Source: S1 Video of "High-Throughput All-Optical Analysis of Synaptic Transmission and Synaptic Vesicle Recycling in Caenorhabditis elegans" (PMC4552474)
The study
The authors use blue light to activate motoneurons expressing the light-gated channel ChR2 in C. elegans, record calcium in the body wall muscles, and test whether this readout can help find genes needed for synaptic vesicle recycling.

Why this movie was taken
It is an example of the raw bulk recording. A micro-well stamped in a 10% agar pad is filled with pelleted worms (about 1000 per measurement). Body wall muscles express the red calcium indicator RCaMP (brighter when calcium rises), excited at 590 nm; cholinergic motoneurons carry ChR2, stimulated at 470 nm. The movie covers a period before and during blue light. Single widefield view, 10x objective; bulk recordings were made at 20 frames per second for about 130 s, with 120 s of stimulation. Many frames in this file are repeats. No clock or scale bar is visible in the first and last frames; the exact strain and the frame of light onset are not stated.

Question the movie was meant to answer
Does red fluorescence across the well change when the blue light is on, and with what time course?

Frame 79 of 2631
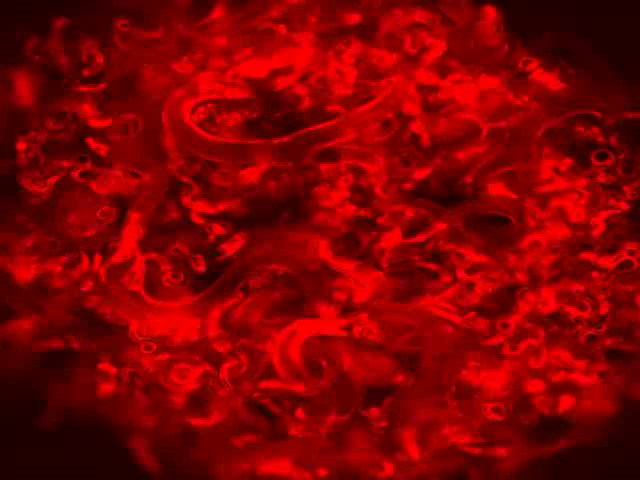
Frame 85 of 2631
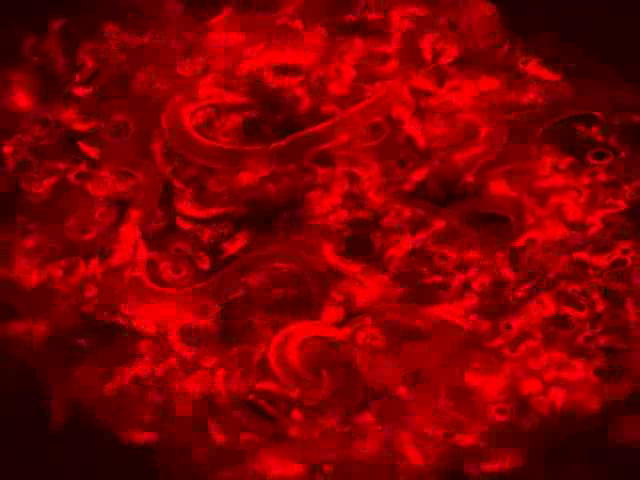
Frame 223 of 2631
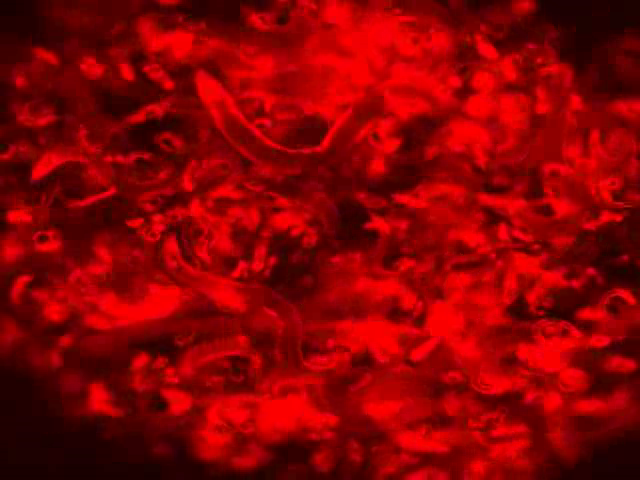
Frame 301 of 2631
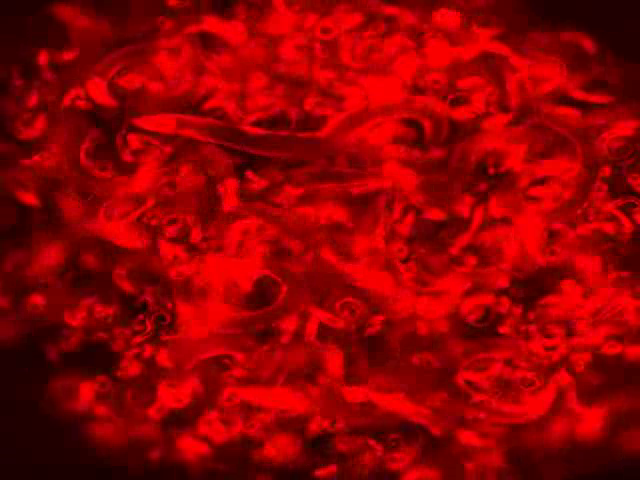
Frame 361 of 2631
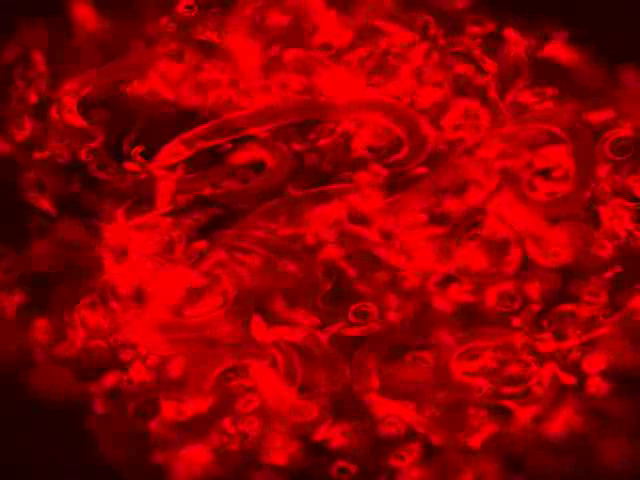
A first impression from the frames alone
The slow rise and the small residue after light-off nearly reconcile if blue light multiplies RCaMP signal, leaving a separate loss in the blue-excited component. The notes measure a roughly threefold step, a slow rise of about 20% of that step, a late level slightly below the step, and about 6% above baseline after offset. If blue light simply adds a constant, the slow rise equals roughly 40% of baseline, which is hard to match with the small residue. If blue light also excites RCaMP, calcium changes are amplified with it, and the same rise is only about 13% of total signal, within the range reported for single worms. The late level would then be about 3% below the step while the 590 nm signal is about 6% above baseline, so roughly 9% of the blue-specific component has been lost. Bleaching of blue-excited fluorescence, not falling release, could therefore cause much of the slow decline. These figures are approximate arithmetic on display values, and background offset would change them.

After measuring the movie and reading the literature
Blue-lit glow fades during the recording
In this one film of a worm pellet, blue light triples the red glow, but switching it off two minutes later removes about 8% less light than was added (about 20% less in the centre), so part of the slow fade read as tiring synapses may not be calcium at all; why the glow is lost was not tested.

Three tests would decide the cause: blue-off gaps, worms without retinal filmed through light-off, and indicator worms without the channel. None could be run. What follows is one movie, with one light-on and one light-off.

A pellet of worms carries a red calcium indicator in muscle and a blue-gated channel in motoneurons. Blue light makes the red image jump threefold, climb for about 13 s and fade for nearly two minutes. These raw figures are as the first reader stated.

The on and off steps are unequal. Blue adds 85.7 units and its removal takes away 78.2. The step-down is smaller in 81 of 81 frame pairings and at all five display gammas tried. In the centre the loss is 20%, although the blue-free signal there is the same before and after (45.9, 45.3). A constant blue offset plus calcium does not fit that.

Part of the reader's arithmetic fails. The 6% residue after light-off is not general: it is confined to the margin, into which worms spread, and is absent from the centre. The 9% is loss of the step or of total gain; the blue-only part in a multiplicative model loses 14-18%, depending on an unknown display offset.

Movement clearly contributes. Four of 16 tiles, at the edges, gain step, and step change tracks local material (r = 0.80). Yet gain falls in 16 of 16 tiles, and after allowing for material the median step ratio is 0.91, below 1 in 12 of 16.

Is the jump multiplicative? Block slope is about 3.4, where a uniform veil gives 1, and fine structure gains 2.7-fold. Gut autofluorescence or YFP in the same bodies could mimic part of this. Fine-structure gain is higher, not lower, at light-off, which speaks against loss in muscle itself.

How much of the fade is not calcium? If linear, 27-31% across the field and about 45% in the centre (additive), 34-71% multiplicative. Controls without retinal drift to about -0.04, and wild-type contraction persists. Against a large effect, S2 Fig A loses only a tenth of its fall this way, unc-25 wells barely decline, and single wild-type worms fall further than their controls. Fatigue remains real in unc-26, whose currents run down.

The paper plots the ingredients and subtracts a constant; I found no comparison of the two steps. A later paper states the same ambiguity for another red sensor. This is a caution about late absolute values in this recording; whether genotype rankings are affected is untested.

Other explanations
1. Worms moving, contracting or spreading: certain contributor, 0.3 as main cause. For: step ratio tracks the relaxed 590 nm ratio across tiles (r = 0.80); margin gains, centre loses; the residue is only marginal. Against: gain falls in 16 of 16 tiles; central 590 nm is unchanged.
2. Non-calcium blue signal (gut autofluorescence, ChR2::YFP tail) that bleaches separately: 0.4 as main source of the step. For: Akerboom 2013 attributes its small step to autofluorescence; dim and mid-level pixels lose most. Against: fine-structure gain at onset.
3. Raised calcium at light-off lowering the gain over a constant non-calcium step: possible at the margin, where 590 nm decays 44.1 -> 40.7; not in the centre, where there is no residue. 0.1.
4. Blue LED drift: 0.1; background stays near 30 but is too coarse to exclude a few percent.
5. Fatigue alone over a constant blue offset: disfavoured in this movie by the unequal steps. Fatigue as well is likely: genotypes differ under the same optics (Fig 2) and unc-26 currents run down (Fig 3).
6. Display nonlinearity: the step loss keeps its sign at 5 of 5 gammas.
7. RCaMP photoswitching: 0.05; none found by Akerboom.

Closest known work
Nearest: PMC10102542 (pOpsicle 2023), opened by passages: with red pHuji and ChR2 in worms, signal under blue could not be quantified because 'blue light increased autofluorescence and/or further excited pHuji'; bleaching hard to estimate under alternating light. Same ambiguity, different sensor.
PMC3586699 (Akerboom 2013), opened by passages: same indicator with ChR2 in worm muscle; small blue-evoked step attributed to autofluorescence and subtracted; little photobleaching; no photoswitching. Differs: 0.1-1.2 s pulses.
PMC12610399 (2025), opened by passages: gut-granule autofluorescence, red included, dissipates under blue. No RCaMP.
PMC13167472, PMC12640144: search abstracts only.
Left as new: the unequal on and off steps in a 120 s bulk RCaMP recording, measured in one movie and one printed trace.

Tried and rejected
My first reading that the blue-free image is brighter at the end because of residual calcium: rejected for the centre, where it is unchanged; the excess is marginal. Band-pass gain to place the loss in muscle or diffuse signal: inconclusive, fine-scale gain is higher at offset. Corner pixels as LED monitor: worms enter corners, values quantised. A single display or camera offset: not recoverable, ranges given. S2 Fig A as the same recording: rejected, later peak and opposite residue. S2 Fig A as proof of a multiplicative loss: rejected, a high offset needs almost none (-0.5% at offset 1547).

